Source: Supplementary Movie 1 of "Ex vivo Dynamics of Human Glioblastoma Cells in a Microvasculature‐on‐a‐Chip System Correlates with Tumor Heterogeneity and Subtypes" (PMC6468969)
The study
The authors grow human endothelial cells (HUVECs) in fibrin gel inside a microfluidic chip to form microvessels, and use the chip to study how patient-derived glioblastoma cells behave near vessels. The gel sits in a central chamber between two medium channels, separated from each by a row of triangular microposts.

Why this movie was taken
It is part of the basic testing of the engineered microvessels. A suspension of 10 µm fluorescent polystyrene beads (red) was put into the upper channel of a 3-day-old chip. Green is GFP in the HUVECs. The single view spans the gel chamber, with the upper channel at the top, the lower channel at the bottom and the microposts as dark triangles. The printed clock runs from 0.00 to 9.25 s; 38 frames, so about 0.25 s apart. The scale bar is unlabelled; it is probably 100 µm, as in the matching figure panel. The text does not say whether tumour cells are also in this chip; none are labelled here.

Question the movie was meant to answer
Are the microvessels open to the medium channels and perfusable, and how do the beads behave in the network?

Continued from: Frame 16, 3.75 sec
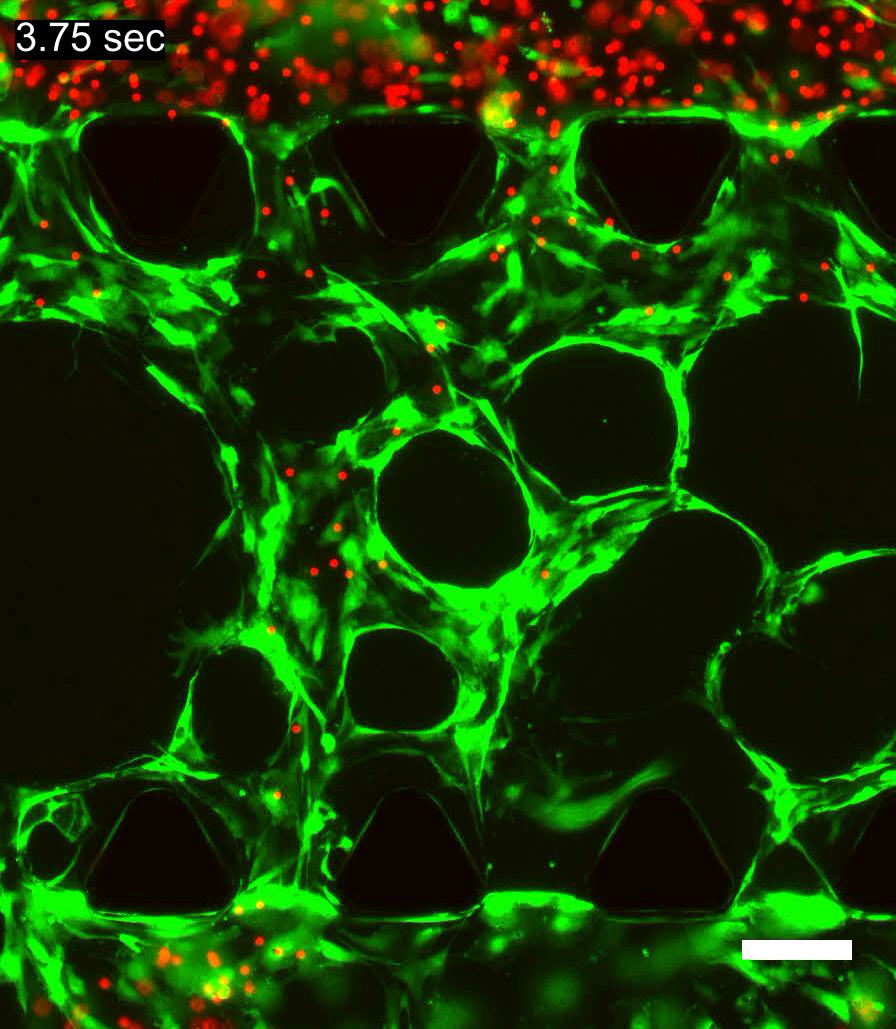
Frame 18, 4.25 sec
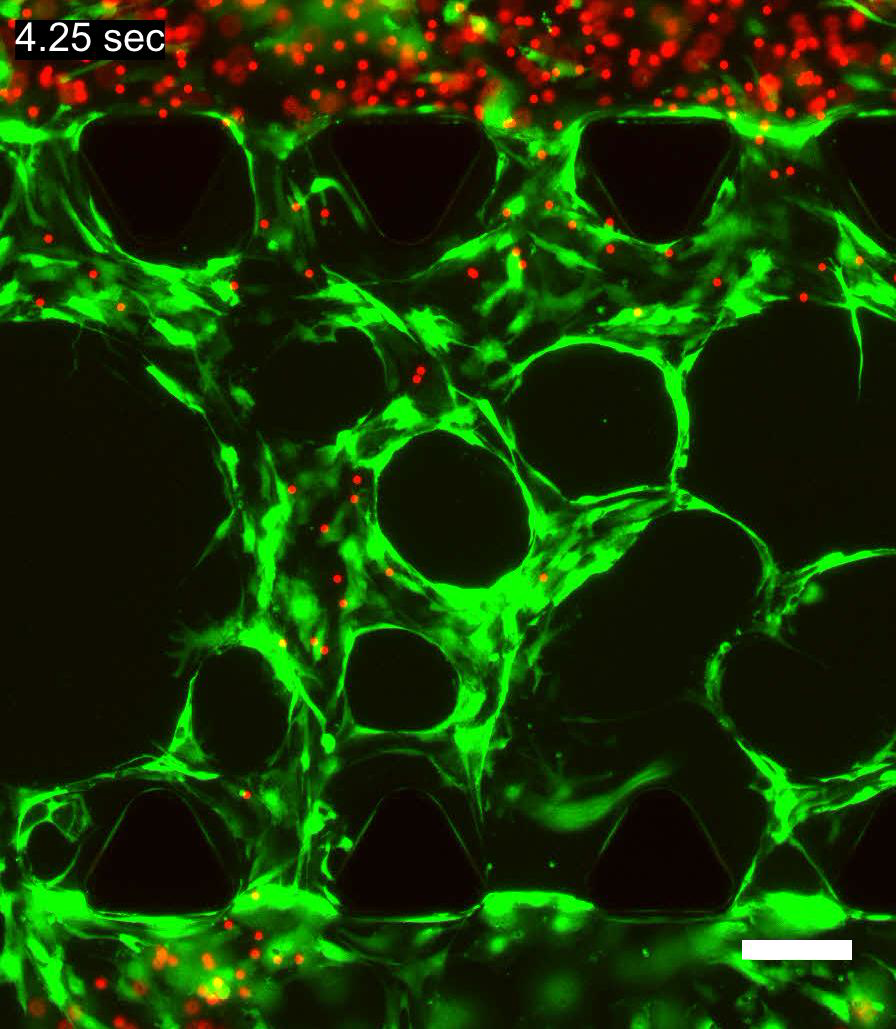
The endothelium keeps imposing much the same acceleration and braking on each new bead, so the passage's geometry sets the shape of the flow, while a bead's streamline sets how fast it goes. In the passage beside the central island, the former laggard peaks at only about 47 µm per quarter second (if the bar is 100 µm), then brakes to 27 as the lumen opens. It stays slower than its predecessors even inside the constriction, as a bead near a wall or at another depth would. The bead entering behind it takes about 43 then 66 µm, matching the faster ones. Upstream, a bead making 20–25 µm catches one making 14–17, and the two now lie side by side, probably on streamlines converging into the constriction.

The slow bead at the cord above the lower-left island picks up from about 6 to 10 µm as it rounds the cord, favouring wall-slowed flow over firm adhesion. From the second upper gap, a bead turns outward along the small upper-left island, toward the other feeder. The endothelium, trapped beads and creeping central branch are unchanged.

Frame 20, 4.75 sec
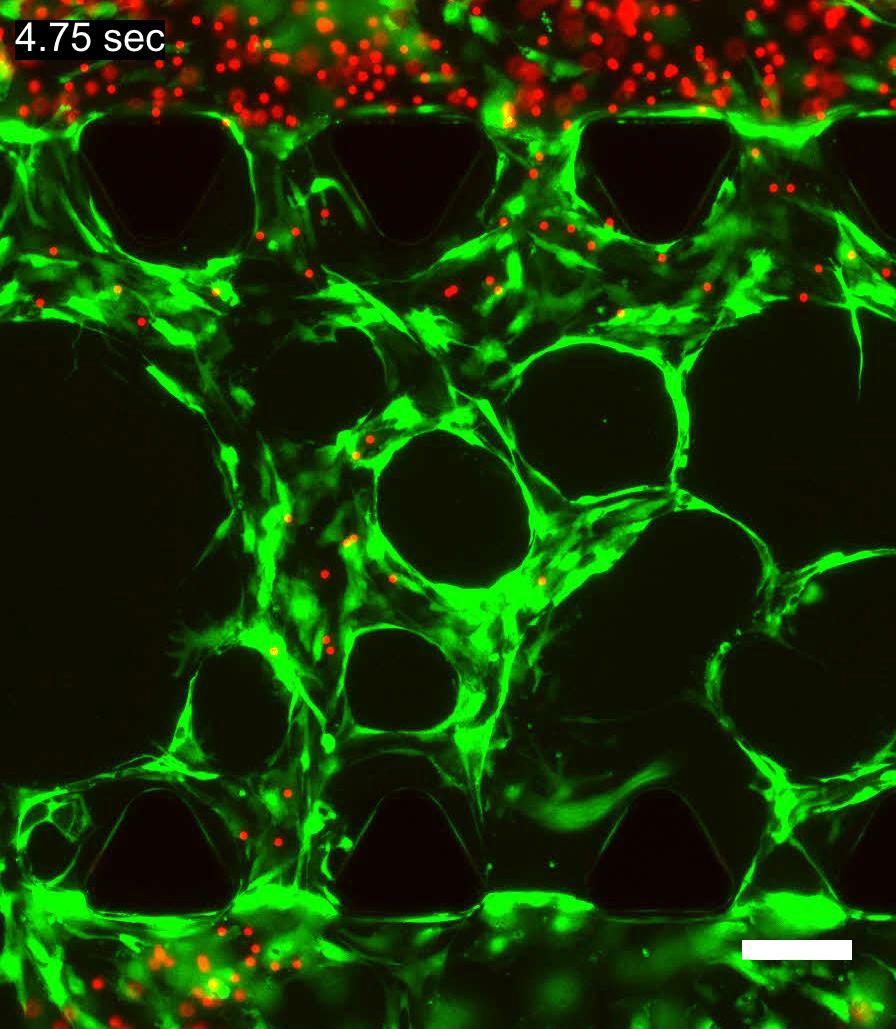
The endothelium is funnelling and stretching the bead stream: lumens that narrow pull neighbours apart, and lumens that widen let them bunch. The side-by-side pair entering the passage beside the central island moves about 30 µm in the first quarter second (if the bar is 100 µm) and apparently merges into one spot over bright HUVECs. It then separates, with steps of about 63 and 44 µm. Two 10 µm beads overlapping in projection must lie at different depths, so this lumen is probably at least about 20 µm deep. Just downstream, the bead that followed the former laggard brakes from 34 to 24 µm and closes on it from behind.

Beneath the first upper post, a bead moves outward at about 9 µm per step while another comes inward at about 11, so both gaps drain toward the same outer feeder.

The neck still passes beads at about 55–90 µm per step. The bead at the cord slows to about 4 µm, so its earlier pickup was not a release into fast flow. Below the third gap, a bead drops from about 8 to 1 µm in one step, so it has probably just lodged on endothelium. The other trapped beads, the endothelium and the creeping central branch are unchanged.

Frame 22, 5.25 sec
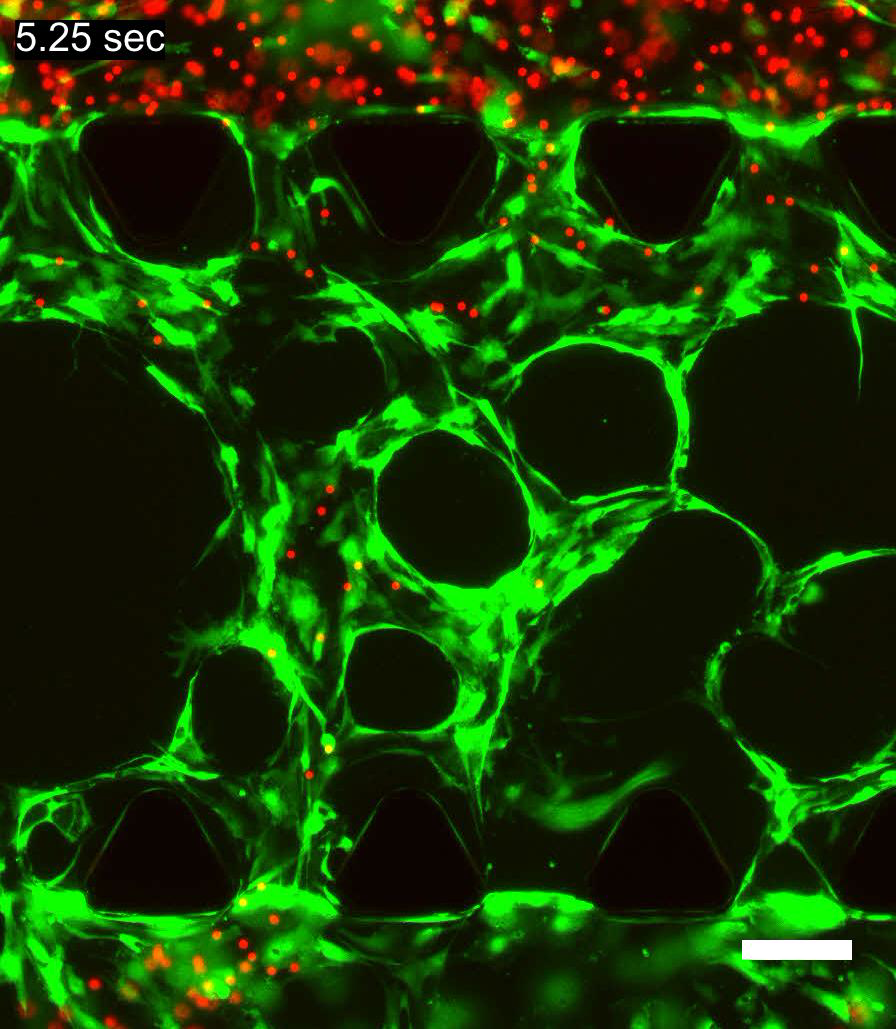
The vessel layout is separating fast through-flow from nearly stagnant side regions. Where the branch between the central islands meets the main vessel, two beads overlapping at the start split: the one nearer the main stream takes steps of about 22 and 19 µm, the other only 14 and 10 (if the bar is 100 µm). A third, deeper in that corner, moves just 3–4 µm, and the creeping bead farther along the branch only 1–2. The branch is therefore probably wet and connected but bypassed, with little pressure drop.

The pair leaving the passage beside the central island brakes together from about 38 to 22 µm. In the neck, another pair nearly meets, then parts: one speeds up to about 66 µm while its partner makes only about 46 beside a rounded endothelial cell, perhaps by wall drag.

Upstream, two touching beads slow from about 11 to 7 µm while two followers close in at 15–18. Third-gap inflow continues; the endothelium and trapped beads are unchanged.

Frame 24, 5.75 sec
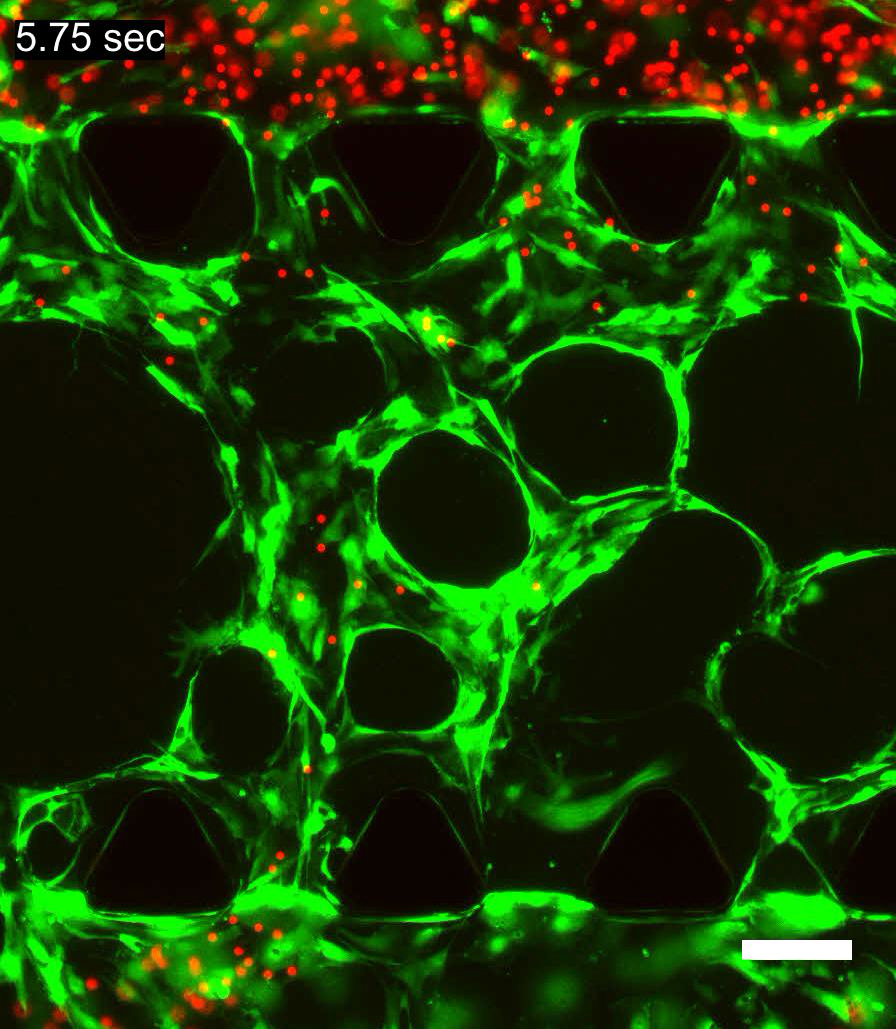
The endothelium's passages sort beads by streamline: the passage beside the central island takes in neighbouring streams at different speeds, so arrival order is not kept. The two followers cover about 15–20 µm per quarter second (if the bar is 100 µm) and pass the touching pair, which makes only 8–9, probably nearer a wall or at another depth.

The corner beside the main vessel separates beads too. The one nearer the stream gains speed toward the neck, from about 21 to 29 µm, while its former partner falls to about 8. Through the neck, another covers about 53 then 68 µm; two entering the outlet brake from about 71 and 59 to 35 and 33, repeating the earlier profile.

On the outer feeder, beads from the first and second gaps converge at only 6–11 µm per step, confirming a slower route. A bead on the cord above the lower-left island no longer moves measurably, so contact or adhesion there now looks more likely. The endothelium and creeping central branch are unchanged.

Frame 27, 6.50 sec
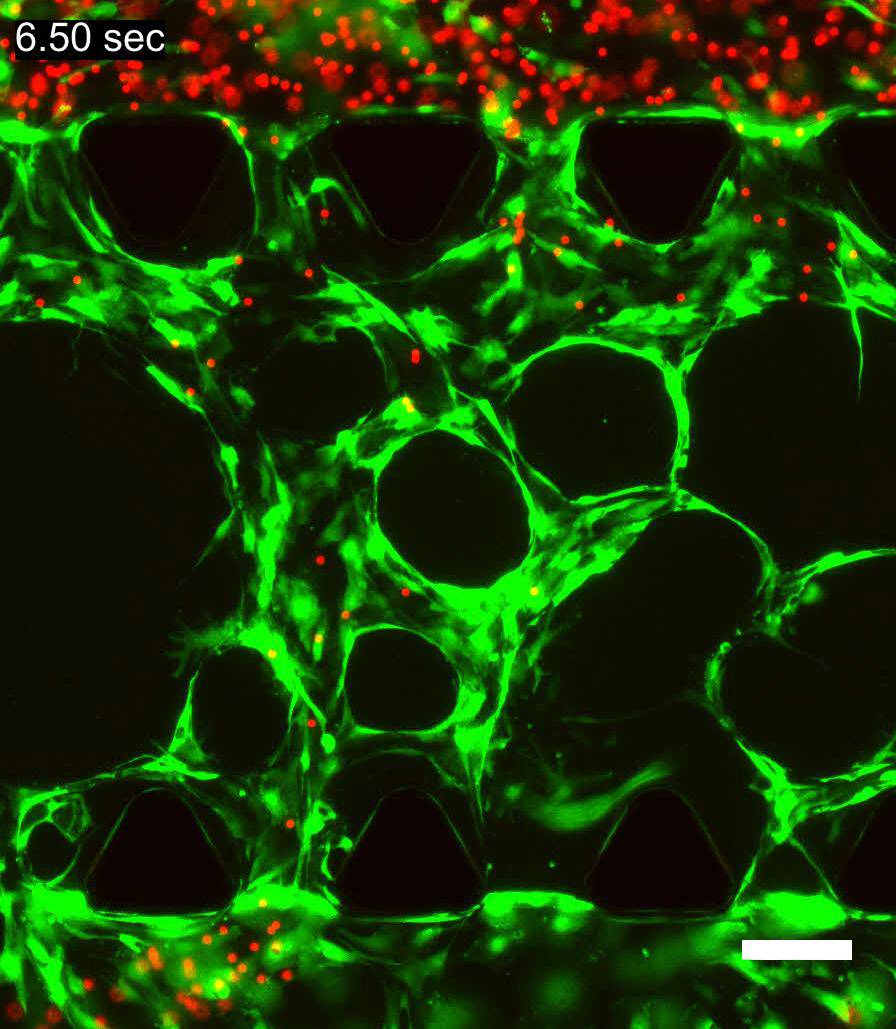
The network is still perfused through the same constrictions, but medium now moves through it more slowly, so the driving pressure has probably dropped. The outer feeder shows this best: its beads make about 10–15 µm per quarter second (if the bar is 100 µm) where beads in the first two seconds made about 19–30. Below the third gap, where inflow earlier ran at about 14–19 µm, a bead cluster stretches into a file at 6–13, so it is not one rigid clump. All routes slowing together fits a falling head between the channels, probably as medium levels equalise, better than one blocked vessel, though the movie does not report pressure.

The endothelium's funnelling is unchanged in form. The two beads that overtook the touching pair speed up together, about 16, 21 and 30 µm, and partly overlap over the same bright HUVECs as an earlier pair. The touching pair stays together and lags at about 8, 9, then 13.

Below, the slow corner bead picks up from about 8 to 13 µm as it rejoins the main vessel, arguing against adhesion. Others reach the neck at rising speed (about 25, 35, then 56 µm), and one leaving it slows from 58 to 35. A bead from the second gap stops abruptly, from about 6 to 1 µm, and the cord bead stays fixed, favouring lodging or adhesion. The central branch is nearly stagnant and the endothelium unchanged.

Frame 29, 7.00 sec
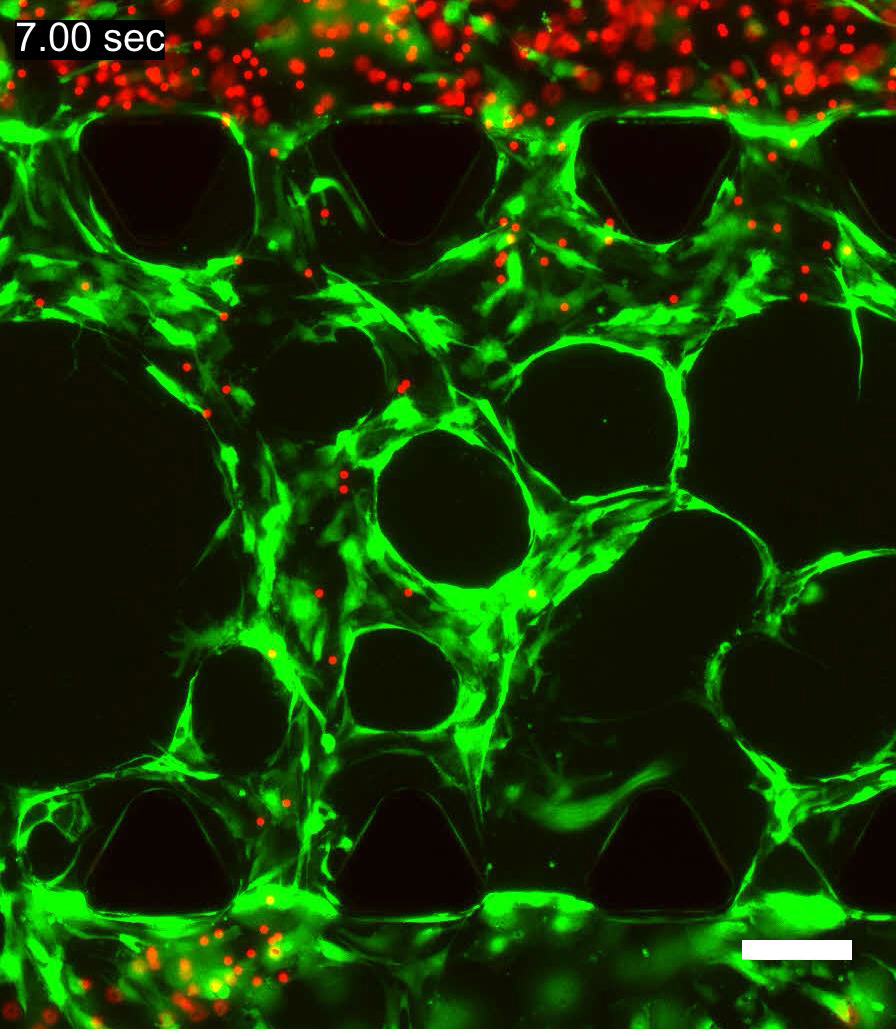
The endothelial passages still set where beads speed up and brake, but under a weaker flow. The two beads that overlapped over bright HUVECs beside the central island leave at about 48–57, then 39 µm per quarter second (if the bar is 100 µm), braking where the lumen opens; beads here peaked at about 66–79 in the first seconds. The touching pair behind speeds up from about 12 to 18 µm without parting, and its axis appears to tilt. They may be stuck together and turning in shear, or simply riding neighbouring slow streamlines; the constriction just ahead should tell these apart.

The former corner bead accelerates from about 18 to 25 µm, so it was slow flow, not adhesion, that held it. In the neck, another covers about 70 then 90 µm, so the fastest streamlines there remain quick. Three beads on the outer feeder advance together at 12–14 µm, somewhat faster than seen higher up but only about half the pace of the first beads in that stretch.

The third-gap file keeps stretching. The corner beside the central branch stays nearly stagnant; the cord bead and endothelium are unchanged.

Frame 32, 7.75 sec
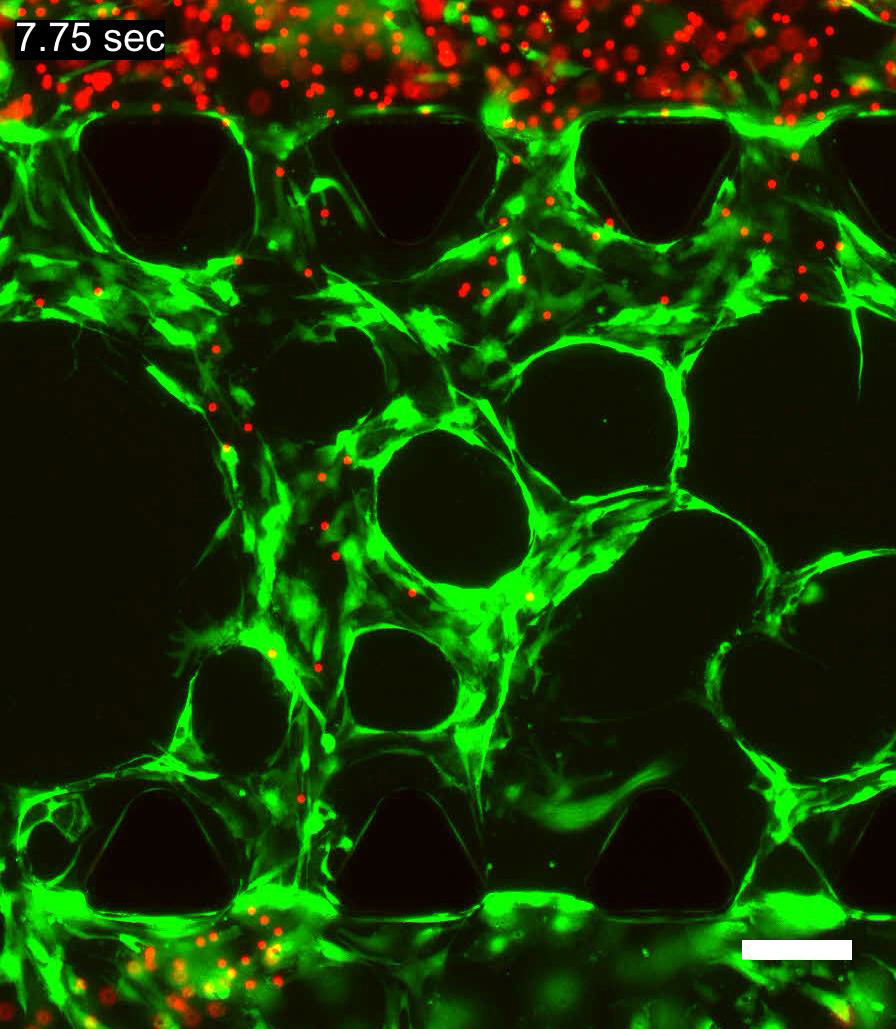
The lumen beside the central island now pulls the touching pair apart, so these two beads were not stuck together but riding neighbouring slow streamlines. On reaching the constriction, the leader takes about 44 µm in the first quarter second (if the bar is 100 µm) and its partner about 22, opening a gap of roughly 30 µm. The leader makes about 43 again, then brakes to about 21, while the partner, still in the passage, reaches about 34. The endothelium imposes the same pattern as on earlier beads, but with a lower peak.

A new touching pair descends from the third gap at about 11–15 µm per step, overtaking a neighbour at 5–7. The same constriction will test whether it is a true doublet.

In the neck, a bead speeds up from about 36 to 60 µm, and the outer feeder moves at 8–15, so perfusion continues, though the outer feeder is still well below its pace in the first seconds. The central branch stays almost stagnant; the cord bead and endothelium are unchanged.

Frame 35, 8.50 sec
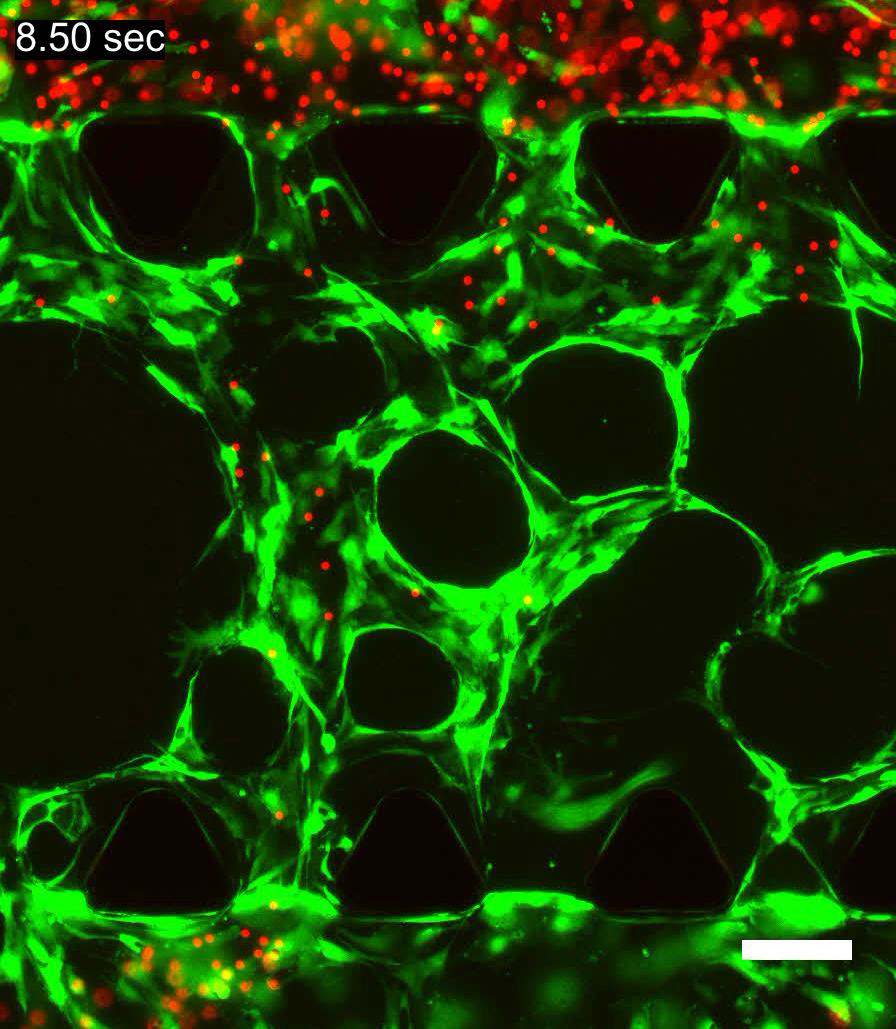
The lumen below the passage beside the central island is acting as a slow, wide collecting reach, fed by a narrow inlet and emptied by a faster neck. The former touching pair brakes together there, one bead from about 18 to 9 µm per quarter second and the other to 12–14 (if the bar is 100 µm). Two beads farther down make only 12 and 18, while one in the neck covers 46–52 beside the rounded endothelial cell, then another brakes from 44 to 27 at the outlet.

These steps are smaller than those first seen in the same places: the reach then ran at about 20–30 µm, the neck at about 70–110. Slow streamlines alone would not explain a drop on every route, so a continuing loss of driving pressure is the likelier cause. The new touching pair upstream averages about 14 and is not yet in the constriction, so its test is pending.

On the outer feeder, a bead at 12–16 closes on one at 8–9 beside the endothelial wall, as wall drag predicts. The central branch, trapped beads and endothelium are unchanged.

